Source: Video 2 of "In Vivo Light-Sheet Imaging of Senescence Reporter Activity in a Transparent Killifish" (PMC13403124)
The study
A methods paper on mounting and imaging living, anaesthetised African turquoise killifish (Nothobranchius furzeri) in a light-sheet microscope (Zeiss Lightsheet Z.1). The protocol uses a transparent line lacking body pigment cells and carrying a cdkn1a (p21)-driven GFP reporter; the caption does not state this fish's genotype.

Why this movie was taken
To document one of the vital parameters (heart activity) checked between fluorescence acquisitions. The fish is 4 days post-hatching, anaesthetised with tricaine, with its body embedded in low-melting-point agarose in a glass capillary and its head and gill region kept free of agarose. The chamber holds anaesthetic solution; the protocol sets it to 26 °C. The heart region is seen from the dorsal side with the integrated overview camera. No fluorescent marker is described for this view, so tones are not reporter signal. Single panel, filmed off the monitor with a smartphone; a mouse pointer is visible, and screen patterning or shifts may come from filming. Frame interval, real duration and scale are not given.

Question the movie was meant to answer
Can heart activity be observed in the mounted, anaesthetised fish, and what is its state during the recording?

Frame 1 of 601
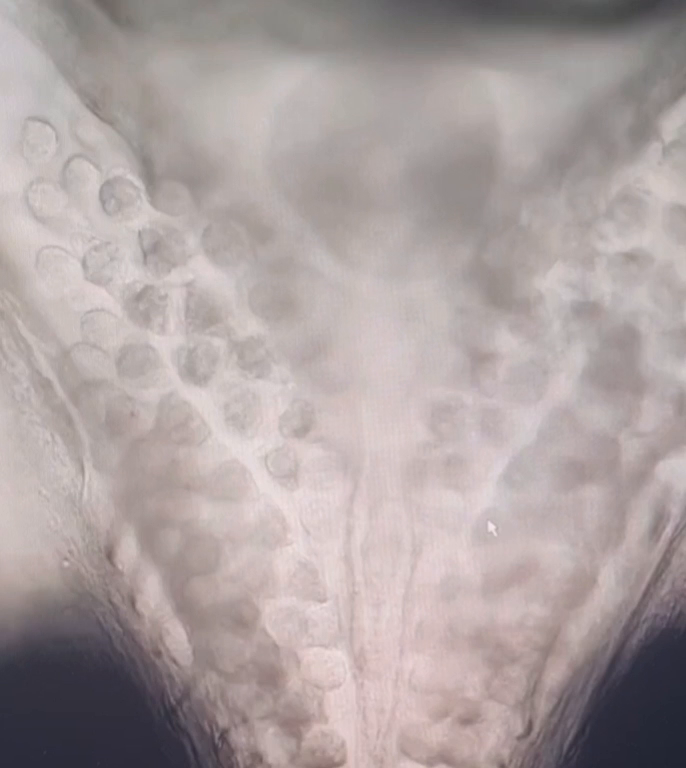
The system is the heart of a killifish four days after hatching, seen in a living, anaesthetised animal. In teleosts, venous blood collects in the sinus venosus, and the atrium and then the ventricle contract to push it through the bulbus arteriosus to the gills. Pacemaker cells near the venous inflow set the rhythm, so the heart can beat without nerve input. Tricaine stops movement mainly by blocking sodium channels in nerves; in zebrafish larvae, usual doses leave muscle able to contract when stimulated directly, and the embryonic heart keeps beating but grows more sensitive with age (PMC4121177). The test is therefore whether a rhythm persists while the motor nerves are silenced and the gills remain free to exchange gas.

With no label, contrast comes from how tissues scatter and absorb light. Two flanks converge on the midline, with dark masses, probably the eyes, outside them, so the narrow end is probably the head. Rounded bodies of similar size lie in rows along pale bars inside each flank. They are probably gill filaments seen end-on along their arches, beneath the gill covers, though this is not proven. A broad, blurred, rounded shadow lies on the midline behind them, where a teleost heart belongs. One frame cannot show whether it beats or whether blood flows.

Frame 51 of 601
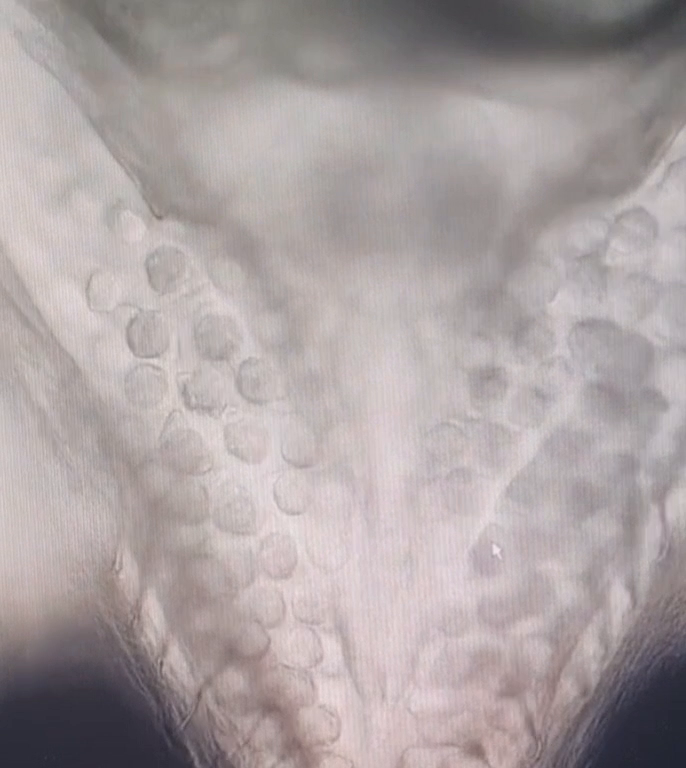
The heart is already beating, although it lies out of focus. Parts of the rounded shadow darken and pale in a repeating cycle of about nine frames, and a wide, rounded border around it pulses with the same period, while the gill region beside it shows no such rhythm. Refocusing would not swing back and forth so regularly. The blur hides which chamber moves; the wide border could be the atrium, or simply the halo of a defocused heart wall.

The rounded bodies keep the same neighbours throughout, and the tissue drifts only in step with the mouse pointer, so that shift comes from the phone. The plane of focus moves through the tissue: the paired-edged midline structure of the throat fades while more bodies beside it gain crisp, complete outlines, and those at the tailward end of one flank blur away. The bodies therefore lie at several depths in a fixed packing, as expected for gill filaments and not for circulating blood cells. No jerk of the throat or flanks is visible, consistent with tricaine quieting the motor nerves.

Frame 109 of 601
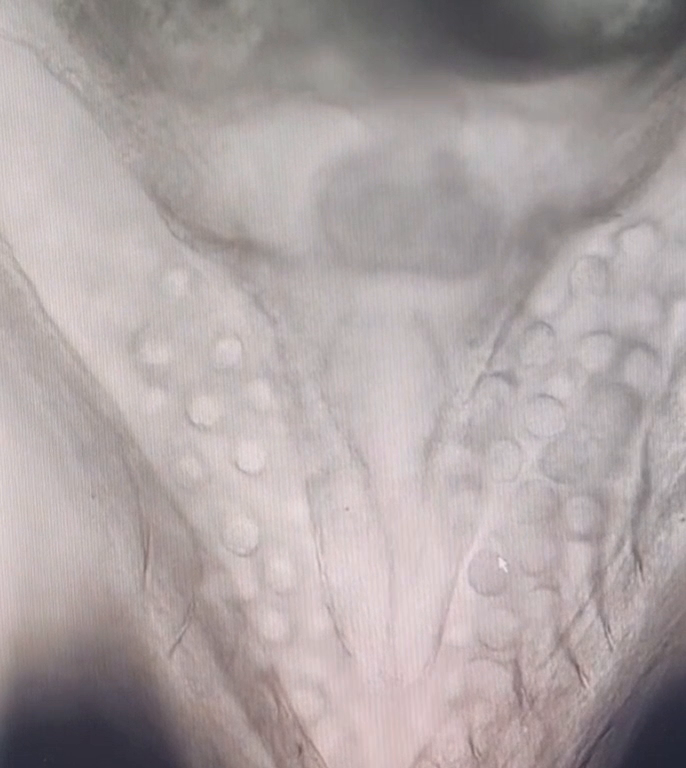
The heart keeps its nine-frame rhythm as it comes into focus. The shadow resolves into a compact, rounded organ with pale space on both sides, as expected for a chamber hanging in the fluid-filled pericardial cavity. Haemoglobin in the blood it holds would probably darken it, even in a fish without pigment cells. Its sharpening comes from focus and is not filling, but the repeated movement of its border is the beat.

A pair of fine walls runs from the heart along the midline toward the head and pulses with the same period, with a pale, tapering column between them. This is the position of the outflow path, so they are probably the walls of the bulbus arteriosus or ventral aorta, stretched by each ejection or tugged by the ventricle. Blood itself is not resolved there.

The presumed gill filaments keep their arrangement while one flank's blur into bright discs and several on the other gain crisp rims, which supports fixed tissue at several depths. Fine creases along the flank margins, probably skin folds of the gill covers, also come into focus without visible twitching.

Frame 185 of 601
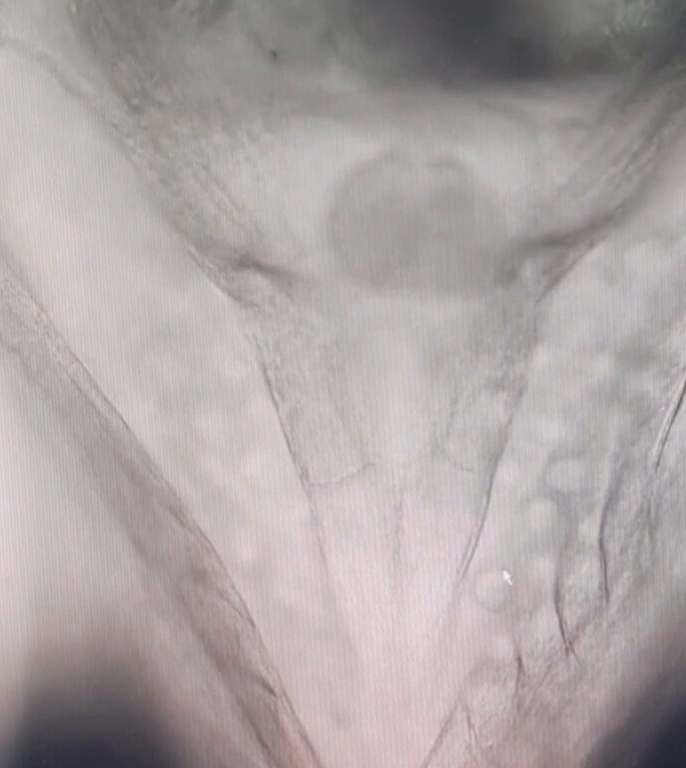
The heart is clearly beating. Its dark chamber is broad and flat along its headward edge, then narrower and rounder, then broad again, about once every nine frames for the whole interval. The width changes by roughly a tenth, while the throat margins beside it hold their positions, so the chamber is shortening in systole and filling in diastole. The chamber's sides move most and the headward edge less. With its thick, even rim and position behind the throat, the chamber is probably the ventricle.

The live view being filmed refreshes only about every three to four frames, so each beat is caught in two or three pictures. The rhythm is therefore sound, but the extremes of each stroke may be missed, a faster beat could appear slowed, and without a time scale the rate per minute is unknown.

A sharper rim and a notch between two lobes at the tailward end also appear as focus reaches the heart; the notch may mark a junction with another chamber. The presumed gill filaments blur, while paired strips beside the midline show fine cross-seams and fibres, as muscle or connective tissue of the throat would. None of this tissue twitches, so the heart works while the skeletal muscle stays quiet.

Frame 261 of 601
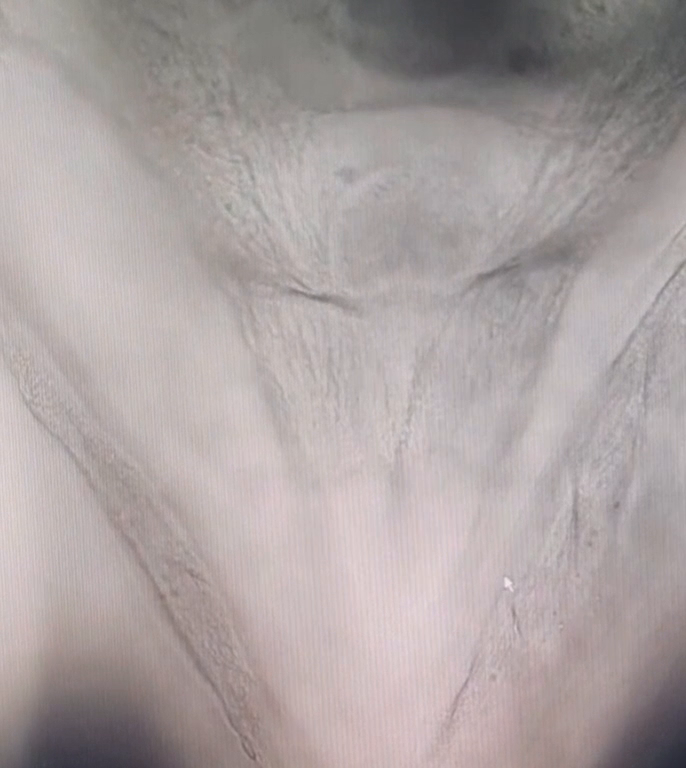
The heart passes through a clear view and then out of focus, but its rhythm does not falter. The chamber border keeps moving in and out about every nine frames, first as a crisp rim and then as a weaker change in shade, so the fading reflects depth and not a failing beat. At its sharpest the rim is smooth and continuous, and the notch between its two lobes persists through the cycle, which makes it real anatomy. Later the headward border repeatedly pales and indents, and darker patches inside the chamber shift. Blood moving within it could do this, but so could focus cutting a curved, moving wall.

Beyond the heart's focal layer, fine parallel fibres come into view, fanning along both sides of the cavity and converging toward the midline headward of it. They are probably muscle or connective tissue of the body wall around the pericardium. Paired folds beside the heart sharpen too, perhaps marking the cavity's edge. A dark speck there stays put as it comes into and out of focus, so it is not a circulating cell. The fibres show no twitching, consistent with maintained anaesthesia.

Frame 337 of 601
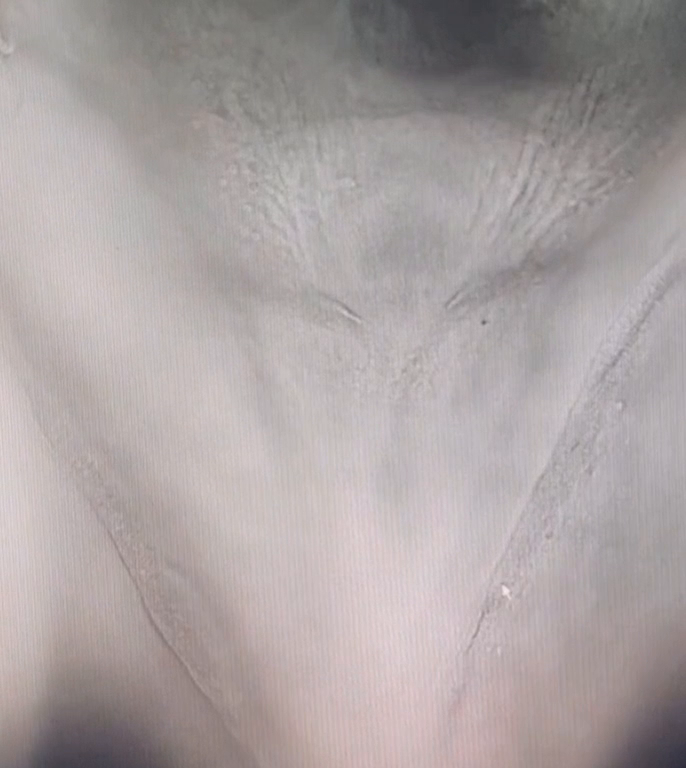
The heart keeps beating at the same nine-frame rhythm, although it now lies well out of focus. Its dark patch repeatedly spreads and shrinks, and a separate grey area toward the tail also strengthens and weakens with that period, with a pale arc between the two at times. The grey area may be the atrium or venous inflow behind the ventricle. The defocus and the slow refresh of the filmed view do not show whether the two alternate, so chamber order remains open.

The surrounding wall appears to slope inward. The paired folds come into focus progressively nearer the midline, and the parallel fibres headward of them give way to granular tissue, probably the skin over the heart. The folds' narrowing gap therefore reflects depth and not contraction. The speck beside the heart turns pale in place, while another sharpens beside one fold; neither travels like a blood cell. The fibres still show no twitching, consistent with maintained anaesthesia.

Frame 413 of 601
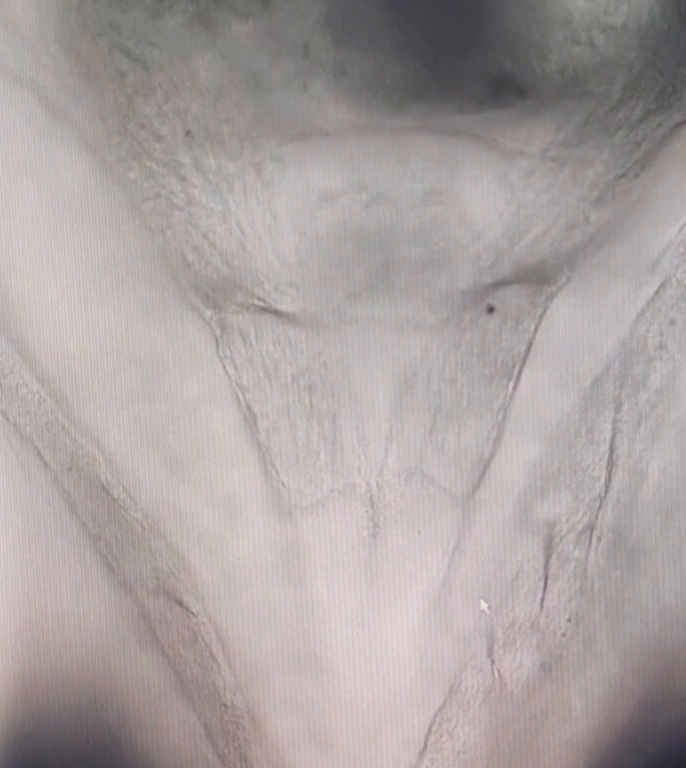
The heart continues to beat at its earlier rhythm, seen weakly at first through defocus. Its shadow changes in breadth and darkness, and short dark streaks and arcs along its tailward border appear, fade and reappear as the chamber moves, while the surrounding wall and folds hold their positions apart from the refocusing. The streaks are probably creases in the moving chamber wall or the edge of a neighbouring chamber, since they keep returning to the same place.

The focus jumps back through the tissue partway through, and the folds' gap widens again, supporting depth as the cause. The folds appear to border the pericardial cavity, perhaps along the pectoral girdle. Beyond them, a tapering band of lengthwise fibres ends at a seam across the midline, separated from the flanks by clear spaces. It is probably the throat muscle of the isthmus, with the gill-cover margins as flanks. The view is described as dorsal, but skin, throat muscle and heart lie in successive layers with no brain or spine seen, so the throat side may in fact face the camera. Neither fibres nor margins visibly twitch, consistent with anaesthesia. The speck beside the fold regains focus without travelling.

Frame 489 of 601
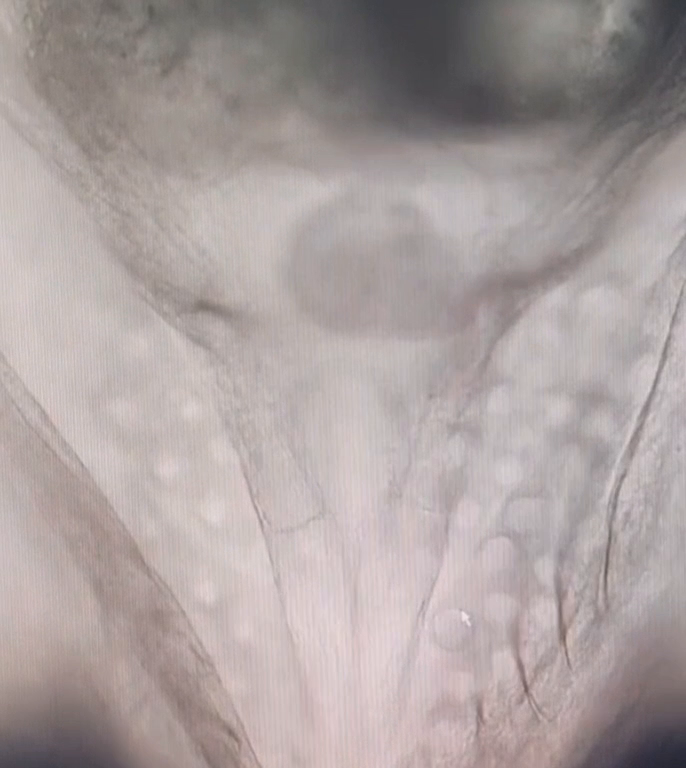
The heart's beat is plain again as its rim comes back into focus. The chamber is rounded, then broad with a flat headward border, then narrower with that border indented, then broad once more, in the same cycle of about nine frames as before the focus left it. The wall beside it does not follow these changes, so they reflect systolic shortening and diastolic filling. The unchanged period argues against any marked slowing while the heart was out of view. The notch at the tailward end persists through these shapes, as fixed anatomy would.

Repeated brief softening of the rim is probably the wall moving through the focal layer or blurring with its own speed, in addition to slower refocusing.

The rounded bodies reappear in loose rows within the spaces between the throat and the gill-cover margins, where gill filaments would lie, though no blood flow is resolved in them. They keep their arrangement, and neither they nor the margins show a clear breathing stroke, so the heart works while the skeletal muscle stays quiet.

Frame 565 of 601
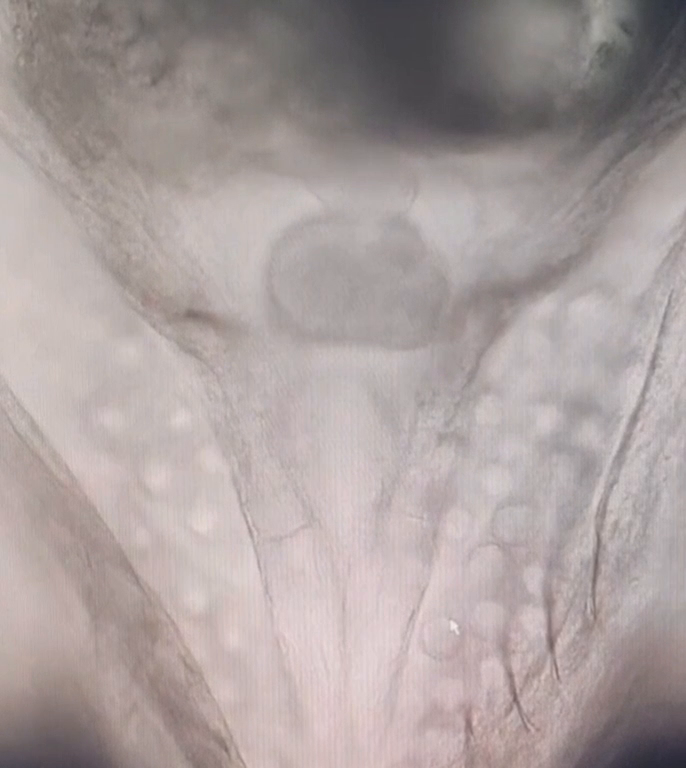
The heart now pulls visibly on its tailward connections. Two fine, curved lines on either side of the notch reach from the chamber toward the rear of the pericardial cavity. They sharpen and fade with the nine-frame period of the beat, while focus on the surrounding wall stays nearly constant, so they are moving with the heart and not just passing through focus. They are probably the walls of the venous inflow (atrium or sinus venosus) or folds of the pericardial lining. If the head lies toward the narrow end, as the throat muscle suggests, the notch more likely marks the inflow side.

The chamber itself swings between broad and narrow by about a tenth of its width on every cycle. When narrow it is rounder; when broad its headward border flattens and its rim is often dark and crisp. Pale patches near the notch come and go, which shifting blood or wall folds could produce. The throat margins, throat fibres and presumed gill filaments keep their places, so skeletal muscle still appears quiet.

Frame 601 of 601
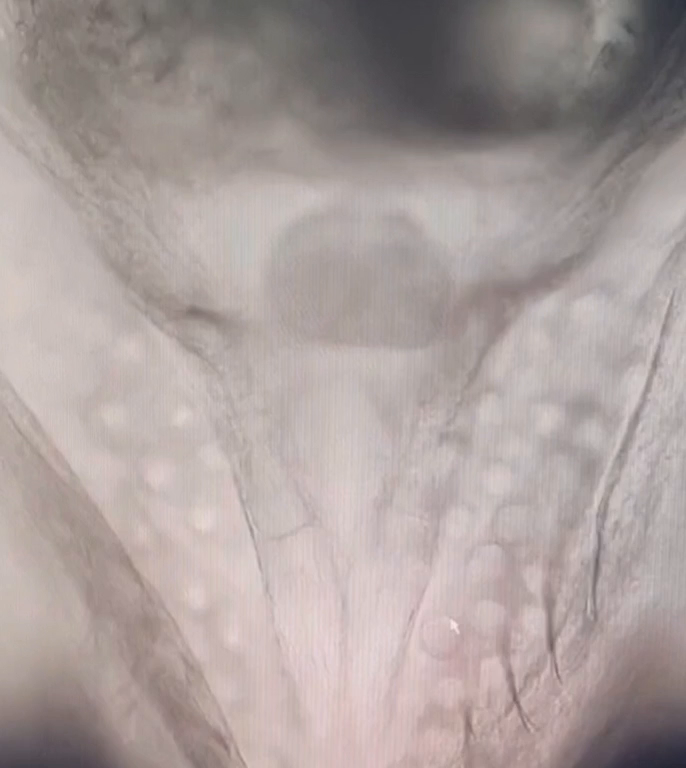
The heart keeps beating to the end of the recording, at the same period of about nine frames as at the start, so no slowing or arrest appears. Its chamber alternates between broad, with a flat headward border, and narrower and rounder, about four times in this short interval, and ends broad with a soft rim. The rim is crisp in some phases and soft in others while the fold beside it and the gill-cover creases change little, as expected for a wall moving through the focal layer or blurred by its own motion. The fine tailward lines keep fading and returning with the beat, so the chamber and its probable inflow move together.

The throat fibres and presumed gill filaments stay in place without a clear breathing stroke. Heart activity can therefore be observed in this mounted fish, with a persistent and apparently regular rhythm while tricaine keeps the motor system quiet. The rate per minute, beat-to-beat variation, pumping strength and gill blood flow remain unmeasured, so normal cardiac function is not established.

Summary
The heart of this four-day-old killifish hangs in a fluid-filled pericardial cavity, where its pacemaker cells are expected to set the rhythm without nerve input. Tricaine stops movement mainly through nerve sodium channels; in zebrafish larvae usual doses spare directly stimulated muscle and the embryonic heart (PMC4121177). The heart beats throughout. In frames 1–51 it is only a blurred shadow between the presumed gills, but the shadow already pulses about every nine frames. By frame 109 it is a compact, dark chamber, and two walls running from it toward the head, probably the outflow path, pulse with it. Around frames 109–185 the chamber, probably the ventricle, narrows and widens by about a tenth on each cycle while the nearby wall stays still. Through frames 261–413 the focus lies on fibres, folds and skin around it; the rhythm persists, more faintly. The sharp heart returns by frame 489 and beats at the same period until frame 601, moving two fine lines at its tailward notch. Throat fibres and presumed gill filaments show no twitching or clear breathing stroke.

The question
Yes: heart activity can be observed in the mounted, anaesthetised fish. The heart beats from beginning to end, about 67 cycles if each takes the apparent 8.9–9.0 frames, and that period stays within about 2% across successive hundred-frame stretches. The best evidence lies around frames 121–189 and 425–601, where the chamber border moves and its neighbours do not; around frames 301–399 the signal is weakest because of defocus. There is no sign of slowing or arrest. If the phone filmed at a typical 30 frames per second in real time, the period would mean roughly 200 beats per minute, but this is a guess: the frame interval is not given, and the filmed display refreshes only every three to four frames, so a faster beat could look slower. Single-beat irregularities, chamber order, pumping strength and blood flow cannot be read, and there is no unanaesthetised comparison. A persistent, apparently regular heartbeat is shown; a normal one is not.

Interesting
1. The heart works while no clear breathing stroke is seen. The gills may then exchange gas only passively, helped by the skin, as in other small fish larvae. I am moderately sure of the stillness, although refocusing could hide a slow stroke, but not of its consequence. The same study describes rhythmic gill movement in an anaesthetised 17-day-old fish, so age, mounting or anaesthetic depth may matter. Test it by recording heart and gill-cover rates across tricaine doses and ages, and during recovery, with oxygen monitored.

2. Two walls on the midline headward of the heart pulse with the beat in the early frames. They may be the bulbus arteriosus or ventral aorta stretched by ejected blood, or tissue tugged by the ventricle; I am sure of the pulsing, moderately sure of the identity. A vessel reporter with fast imaging of blood cells at fixed focus would decide, and would also show whether the rounded bodies beside the throat are gill filaments with flowing blood.

3. The heart has a lasting notch at its tailward end, flanked by fine lines that fade and return with the beat. These may mark the venous inflow or a chamber junction. I am fairly sure the notch is real, but unsure what it is. A heart-muscle reporter with chamber-specific markers, filmed directly at known frame rate, would identify it and show the contraction order.

